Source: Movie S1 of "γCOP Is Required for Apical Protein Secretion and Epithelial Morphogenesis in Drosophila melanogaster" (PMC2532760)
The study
ΓCOP is a subunit of the COPI coatomer, a coat complex of small vesicles in membrane traffic. The authors made γCOP mutations and examined embryos lacking zygotic γCOP, which still carry maternally supplied product. They look in particular at the tracheal system, a network of epithelial tubes that forms without cell division, through cell shape changes and rearrangements.

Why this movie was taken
It is the mutant recording, with no rescue construct, in a set of four movies. One live embryo homozygous for the null allele γCOP10 is filmed. Tracheal cells express αCatenin-GFP (btl-Gal4 UAS-αCat-GFP), shown as white on black; other visible signal is not identified for this movie. Single panel, anterior left, dorsal to the top. Confocal Z stacks with 1 µm steps, projected to flat images, were taken every 2 min; the file has 141 frames. No clock or scale bar is visible in the frames supplied.

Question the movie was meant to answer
How does the tracheal system develop over time in an embryo without zygotic γCOP?

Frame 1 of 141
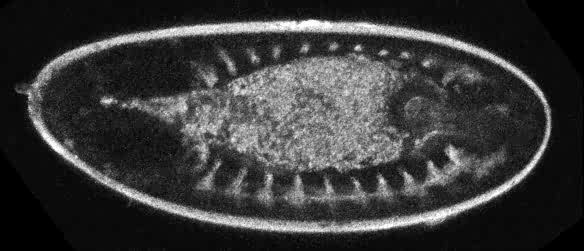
The tracheal system is the fly's airway: paired segmental sacs of epithelial cells that stop dividing, send out branches toward Branchless/FGF through the receptor Breathless, and fuse into a continuous tube network. Breathless-Gal4 drives αCatenin-GFP in these cells, reporting cell positions and, where it concentrates, the adherens junctions that hold cells together as they intercalate. In wild-type embryos, the tubes later secrete a matrix into the lumen, widen and finally fill with gas. This demands heavy ER-to-Golgi traffic, and COPI coats the vesicles that return proteins and membrane from Golgi to ER. Without zygotic γCOP, the embryo depends on a finite maternal supply, so the movie asks which steps that supply can support.

At this point, early patterning and branch outgrowth have evidently succeeded. A regular series of tracheal metameres flanks the yolk; on the side seen more fully, tapered dorsal branches rise toward the dorsal midline from a nearly continuous band, probably the dorsal trunk joining between segments. The broad, granular yolk, probably autofluorescent, still lies between the two rows, suggesting roughly stage 13–14, before dorsal closure is complete. Lumen width and junction continuity cannot be judged at this resolution.

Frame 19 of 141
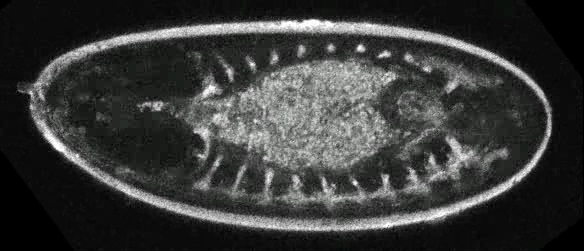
Over these 36 min the tracheal branches keep remodelling, so the maternal γCOP supply still supports cell migration and rearrangement. In the more fully seen row, the anterior dorsal branches become slimmer and better defined while staying attached to the trunk. In wild-type embryos, leading cells pull on the stalk and paired cells slide into single file, exchanging intercellular for self-sealing junctions. That intercalation probably underlies the thinning here, although individual junctions are not resolved. In the most anterior metamere, αCatenin-GFP cells on both sides gather into distinct, curved branches against the yolk, most clearly in the second half of the interval.

The yolk's narrow anterior extension withdraws from the head and its main mass narrows, mostly after the first 20 min. Midgut enclosure and dorsal closure could both reshape the yolk this way. Tracheal and whole-embryo morphogenesis thus advance together, with no overt arrest; lumen expansion, a likely secretion-sensitive step, is not yet testable.

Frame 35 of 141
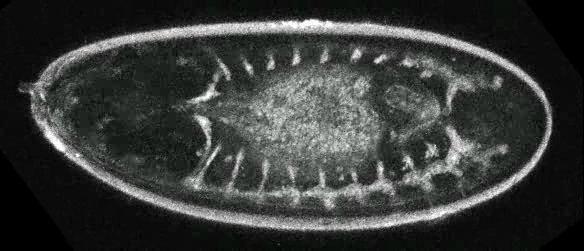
The anterior and posterior tracheal metameres now send branches toward the dorsal midline, so directed migration continues in the mutant. In the most anterior metamere, αCatenin-GFP cells form strong, curved branches whose left and right tips nearly meet, with a gap still visible. In wild-type embryos, such pairs are led by fusion cells that join across the midline; these may be heading for that step, but fusion is not shown. At the posterior end, the branch on the less fully seen side lengthens medially, mostly after frame 27, toward its partner.

The anterior dorsal branches stay slender and attached to an almost continuous trunk, so junctions there withstand the pull. One branch does not keep its link: just anterior to the posterior pair, a stalk fades between about frames 27 and 31, leaving an αCatenin-GFP-rich tip cluster apart from the trunk while its neighbours stay attached. Its stalk cells may have been drawn out too far or lost adhesion, though a stalk too thin to register could look the same.

The yolk's anterior remnant retracts past the anterior tips and its edges become hazier, probably as the midgut encloses it. The epidermis is unlabelled, so dorsal closure cannot be followed, and no lumen is resolved.

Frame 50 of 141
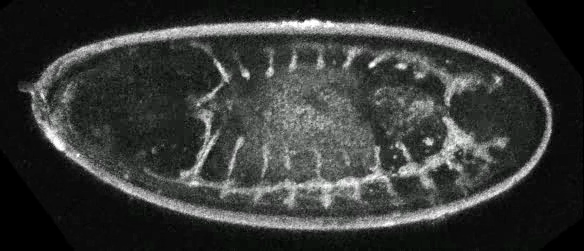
Anterior tracheal branches from the two sides now reach each other at the dorsal midline, so long-range guidance still works without zygotic γCOP. The gap between their tips narrows steadily and is essentially bridged from about frame 47; contact is apparent in projection, but fusion or lumen connection is not shown. The posterior pair also closes to a very small gap. In wild-type embryos, fusion cells make new E-cadherin contacts here before joining the lumens, a step that needs targeted membrane delivery.

On both sides, dorsal branches emerge as stalks with αCatenin-GFP-rich knobs at their ends, probably leading cells pulling a thinning stalk. The posterior cluster that lost its link stays isolated, and a second branch just behind mid-embryo loses its visible stalk at about frame 44. Yolk haze also hides parts of its neighbours, so this second separation is less certain.

The dorsal trunk becomes smoother over most of its length, but two posterior metameres abut with only a thin thread between them, suggesting incomplete trunk fusion. Ventral branches are more distinct.

The yolk dims while the tracheae do not, so bleaching is unlikely; the gut probably now encloses it. The trunk stays narrow and no lumen is clear.

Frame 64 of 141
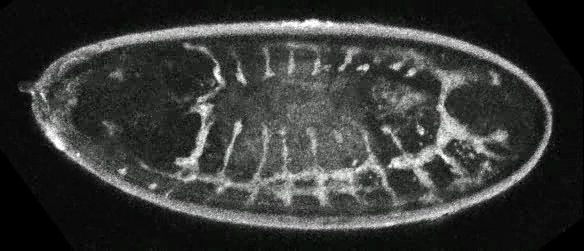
The posterior tracheal branches now meet across the dorsal midline: their small gap closes by about frame 55 and becomes a continuous bridge that holds for the rest of the interval. The anterior bridge also persists and looks sturdier, with a thick branch from the less fully seen side lying against its thinner curved strand. Lasting contact suggests stable adhesion, probably through new E-cadherin/α-catenin junctions between fusion cells, though a joined lumen is not shown.

On the more fully seen side, dorsal branches keep lengthening toward the midline as thin stalks with αCatenin-GFP-rich tips. One mid-embryo stalk that was hard to trace over the yolk becomes continuous with the trunk by about frames 62–64, so yolk haze or thinness had hidden part of it. The cluster just behind mid-embryo and the posterior one gain no stalk even as the yolk dims, which favours real separations there.

Ventral to the trunk, branches lengthen and cross-links become clearer, perhaps early lateral-trunk connections. The trunk thread between two posterior metameres stays thin beside blunt ends, probably incomplete fusion. Maternal γCOP probably still suffices for outgrowth and some contacts; stalk integrity is already less secure.

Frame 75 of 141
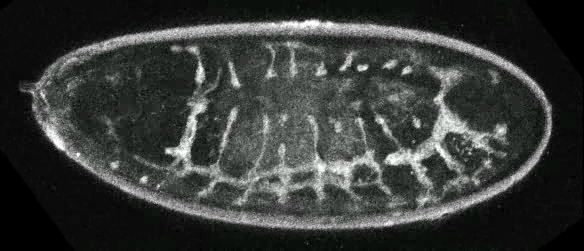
The dorsal branches are being stretched to their limit: leading tips on the more fully seen side move toward the midline over 22 min, and most pull their stalks into fine αCatenin-GFP threads. A further branch, at mid-embryo, now comes apart. From about frame 68 its tip cluster separates from a shortening stump near the trunk, and the gap widens through frame 75, while neighbouring stalks stay traceable. It joins the two clusters further back that already lacked stalks.

Recoil of the stump favours a real break, though an extremely thin stalk could remain. In other work, dorsal branches disintegrate when the apically secreted ZP protein Piopio is missing (PMC10597583), so dwindling coatomer could weaken them by limiting secretion. That remains a guess here.

The anterior bridge resolves into two structures. A thick branch on the less fully seen side shifts anteriorly and ends free or nearly so, while a fine curved strand behind it, clear from about frame 69, still links the two sides. The sturdy look therefore came from overlap. The posterior bridge holds. The last trunk thread between two posterior metameres disappears by about frame 72, leaving a clear notch beside a blunt end. No lumen is clear.

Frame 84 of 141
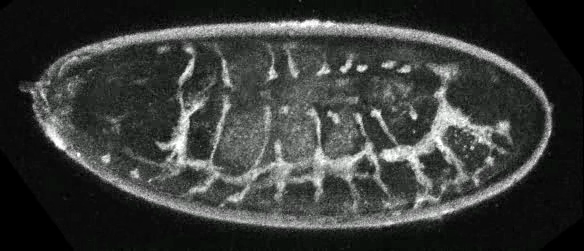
The second anterior pair of dorsal branches is now completing its approach to the dorsal midline. Its opposed tips close most of their gap over these 18 min and nearly touch by frame 84, while both stalks stay attached and drawn out. Directed migration therefore still works, though this is apposition rather than demonstrated fusion.

Just in front, the most anterior metamere is building a second contact. Its broad end on the more fully seen side resolves into a fork. One arm faces the thick branch from the other side across a gap that is empty at about frames 76–82; a fine strand of αCatenin-GFP then spans it at frames 83–84, probably a leading cell's process finding its partner. The other arm trails posteriorly and stays joined to the fine curved strand that made the earlier bridge, so that first contact probably persists.

The mid-embryo branch remains split, and its stump draws back toward the trunk. Two tips further back also lack traceable stalks, so breakage is probably not unique, although depth could hide thin connections. Weakened apical matrix from falling secretion is one possible cause. The trunk notch persists, and no expanded lumen is clear.

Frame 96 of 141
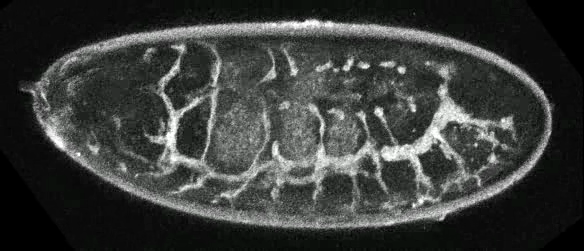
Dorsal anastomosis now succeeds in the anterior tracheal system. The second pair of dorsal branches closes its remaining gap by about frame 88, and by frame 96 forms one smooth αCatenin-GFP cord, consistent with stable junctions between fusion cells; a shared lumen is not shown. The new strand in the most anterior metamere thickens quickly, mostly by frame 89, into a continuous cord, so that contact matures within minutes of forming. Its trailing arm lengthens and appears to touch the second bridge by frames 95–96, although overlap at different depths could look the same.

Further back, the third pair stays apart, but one tip extends a fine point toward the midline. The mid-embryo stump and distal cluster do not reconnect. The cluster behind them lengthens anteriorly, toward a neighbouring tip on its own side instead of the midline, so its cells probably remain motile. The trunk notch persists beside a blunt end, favouring a local fusion failure over a passing focus effect.

Maternal γCOP thus probably still permits adhesion and fusion in places, while other connections fail or lag. The unjoined tips may also depend on the epidermis closing above them, which is not labelled. No expanded lumen is clear.

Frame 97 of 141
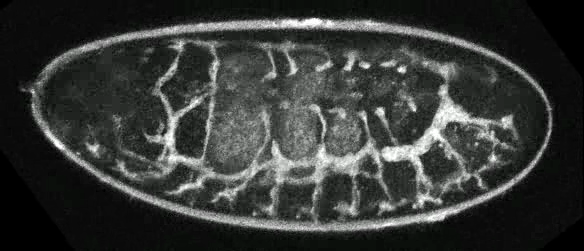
The tracheae probably did not change much in these 2 minutes. Head surface signal vanishes while deeper tracheal parts appear across the whole embryo at once, which points to a deeper optical stack rather than growth.

The new depth does show more of the network. On the less fully seen side, a faint longitudinal strand, probably dorsal trunk, links the bases of the anterior dorsal branches, and a tip that looked detached now has a short stalk leading toward it. Some tips on that side were therefore cells whose stalks lay out of range. Ventrally, the branches extend further and end in αCatenin-GFP-rich clusters, so outgrowth there was also underestimated.

On the more fully seen side, the mid-embryo stump and its distal cluster still lack a visible connection, the two clusters further back gain no stalk, and the trunk notch remains. All survive the change in depth, which strengthens the case for real discontinuities, perhaps from failing adhesion or apical matrix as maternal γCOP declines. The link between the two anterior bridges is unchanged, so it is no weaker in the deeper view, although contact is still not proven.

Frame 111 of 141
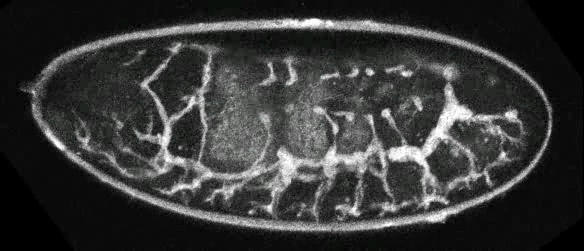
The dorsal tracheal network is now being stretched and redistributed more than extended. In the middle and posterior branches, tips barely advance over these 28 min, but αCatenin-GFP thins near the trunk while thicker segments remain toward the tips. Continued pulling and intercalation could explain this, and the fine stalks still attached show that some junctions hold.

The mid-embryo split does not heal: its distal cells stay a small spot and the stump shortens into the trunk. The next detached cluster behind it keeps lengthening anteriorly and by about frames 106–111 almost reaches the neighbouring branch tip. On the less fully seen side, two tips likewise extend toward each other along the body axis. Tip cells that have not met a midline partner thus probably stay motile and may be finding wrong partners, although fusion is not shown.

Anteriorly, the first bridge bends forward into an angle yet holds, and the trailing arm stays against the second bridge for much of the time, making a real connection more plausible. Darker gaps between yolk lobes suggest midgut constriction, so other morphogenesis continues. The middle tips from the two sides still lie far apart. The trunk notch persists without a clear lumen.

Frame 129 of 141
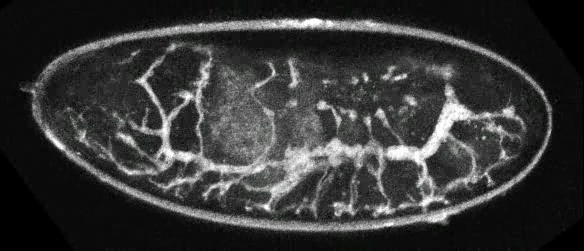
Late fusion still works in places: the third pair of dorsal branches is now linked. The tip on the more fully seen side sends a fine process toward its partner from about frame 123, and by frames 126–129 a thread of αCatenin-GFP spans the gap. This probably marks fusion cells making contact, many minutes after their anterior neighbours. Just behind, the opposite branch faces only the isolated spot left by the mid-embryo split, so failure is local.

Misdirected contacts do not last. On the less fully seen side, a lengthwise thread joins two neighbouring tips, strongest at frames 116–118, then fragments by about 126. The long detached cluster behind mid-embryo also comes close to its neighbour and then shortens.

The mid-embryo trunk cells lose their compact, upright arrangement from about frame 117. They spread into a broad, ragged mesh, the stump merges into it and the connected ventral branch slants forward. Gut movement, tissue tension or loosening epithelial organisation could explain this. The posterior trunk keeps its calibre, so no further widening is seen. The trunk notch narrows but persists, and the second yolk lobe shrinks as gut morphogenesis continues.

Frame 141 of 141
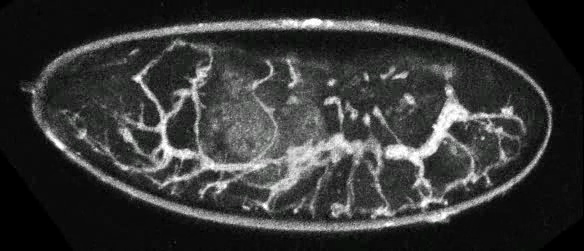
The tracheal network settles into a mixed final state: the anterior connections hold while mid-embryo dorsal branches remain fragmented. Both anterior bridges and the late third link persist for these 24 min, so their αCatenin-GFP-rich contacts are lasting, and the trailing arm stays against the second bridge. That bridge's stalk straightens while its upper part bunches into a ragged, kinked segment, suggesting uneven tension.

The mid-embryo trunk cells are drawn further into lengthwise strands, and at least one dorsal stalk behind them becomes hard to trace while its tip stays in place. Rupture, or thinning below detection, would fit. The trunk notch never closes. Around them the anterior yolk lobe rounds up and pinches, probably from midgut constriction, so gut movement may be pulling on the tracheae.

Overall, maternal γCOP probably supports migration and some fusion, with tube integrity less secure. No clear luminal expansion appears, but αCatenin-GFP does not label the lumen, and without a control here I cannot assign these breaks to lost coatomer or reduced secretion.

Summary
Tracheal cells build a tube network without dividing: leading cells migrate toward FGF, stalk cells intercalate behind them, and fusion cells join neighbouring branches. In this γCOP-null embryo, presumably running on maternal product, a regular series of metameres is present at the start. Dorsal branches then lengthen and thin. The most anterior branches meet across the dorsal midline at about 92 min, the posterior pair at about 108 min, and the second anterior pair at about 174 min, when a second contact in the most anterior metamere also firms up. A thread links the third pair only at about 250 min.

Stalks meanwhile come apart on the more fully seen side: a posterior branch at about 56 min, one behind mid-embryo at about 86 min, and the mid-embryo branch at about 134 min, where the stump recoils. Another stalk fades near the end. Two posterior trunk metameres are joined only by a thread, which is lost by about 142 min and leaves a notch that later narrows but stays open. Some isolated tips extend along the body axis toward neighbours on their own side, but these contacts do not last. From about 232 min, mid-embryo trunk cells spread into a ragged mesh while the gut constricts nearby.

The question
Without zygotic γCOP, tracheal patterning, migration, branch thinning and some lasting contacts proceed (frames 1–64, 83–96, 123–129), but several stalks do not hold (frames 27–31, about 44, 68–84), one trunk junction fails (frames 36–141) and the trunk stays thin. Its mid-embryo outer width remains near 1.5% of embryo length (frames 35–98), whereas in the embryo rescued with the γCOP gene it more than doubles (frames 20–64) and two parallel lines later run along it. γCOP given back only to tracheal cells also gives attached dorsal branches, a continuous trunk and a wider tube. This ties the breaks, notch and narrow trunk to γCOP in the tracheal cells, as far as single embryos allow. It fits earlier work in which zygotic γCOP mutants had narrow dorsal trunks and poor luminal secretion (PMC2276865). αCatenin-GFP does not label the lumen, so secretion itself is not seen here.

The unjoined middle tips are different. They also stay apart in the tracheal-only rescue, whose dorsal closure is incomplete, and γCOP mutants are known not to finish dorsal closure (PMC2276865). The gap therefore probably reflects the epidermis, at least in part.

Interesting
First, stalks separate while their tip cells stay in place and motile. In the embryo given Piopio in its tracheal cells, dorsal branches extend without breaking, which suggests that too little Piopio reaches the apical matrix. I am fairly sure of the mid-embryo and posterior breaks, less so of the one over the yolk. A membrane marker with Piopio staining in mutant and rescued embryos would test whether the stalk cells over-intercalate.

Second, the trunk junction still fails and the trunk does not expand normally in the Piopio embryo, so these defects probably need other secreted or membrane cargo. Fusion-cell markers, E-cadherin imaging and a luminal dye would distinguish failed contact from failed lumen joining.

Third, mid-embryo trunk cells spread into a mesh near the constricting gut. Lost polarity seems less likely, because apical and junctional markers looked nearly normal in zygotic γCOP mutants (PMC2276865); pulling by gut or unclosed epidermis on a thin trunk is my guess, with low confidence. Laser cuts and rescue of the epidermis alone could separate these.

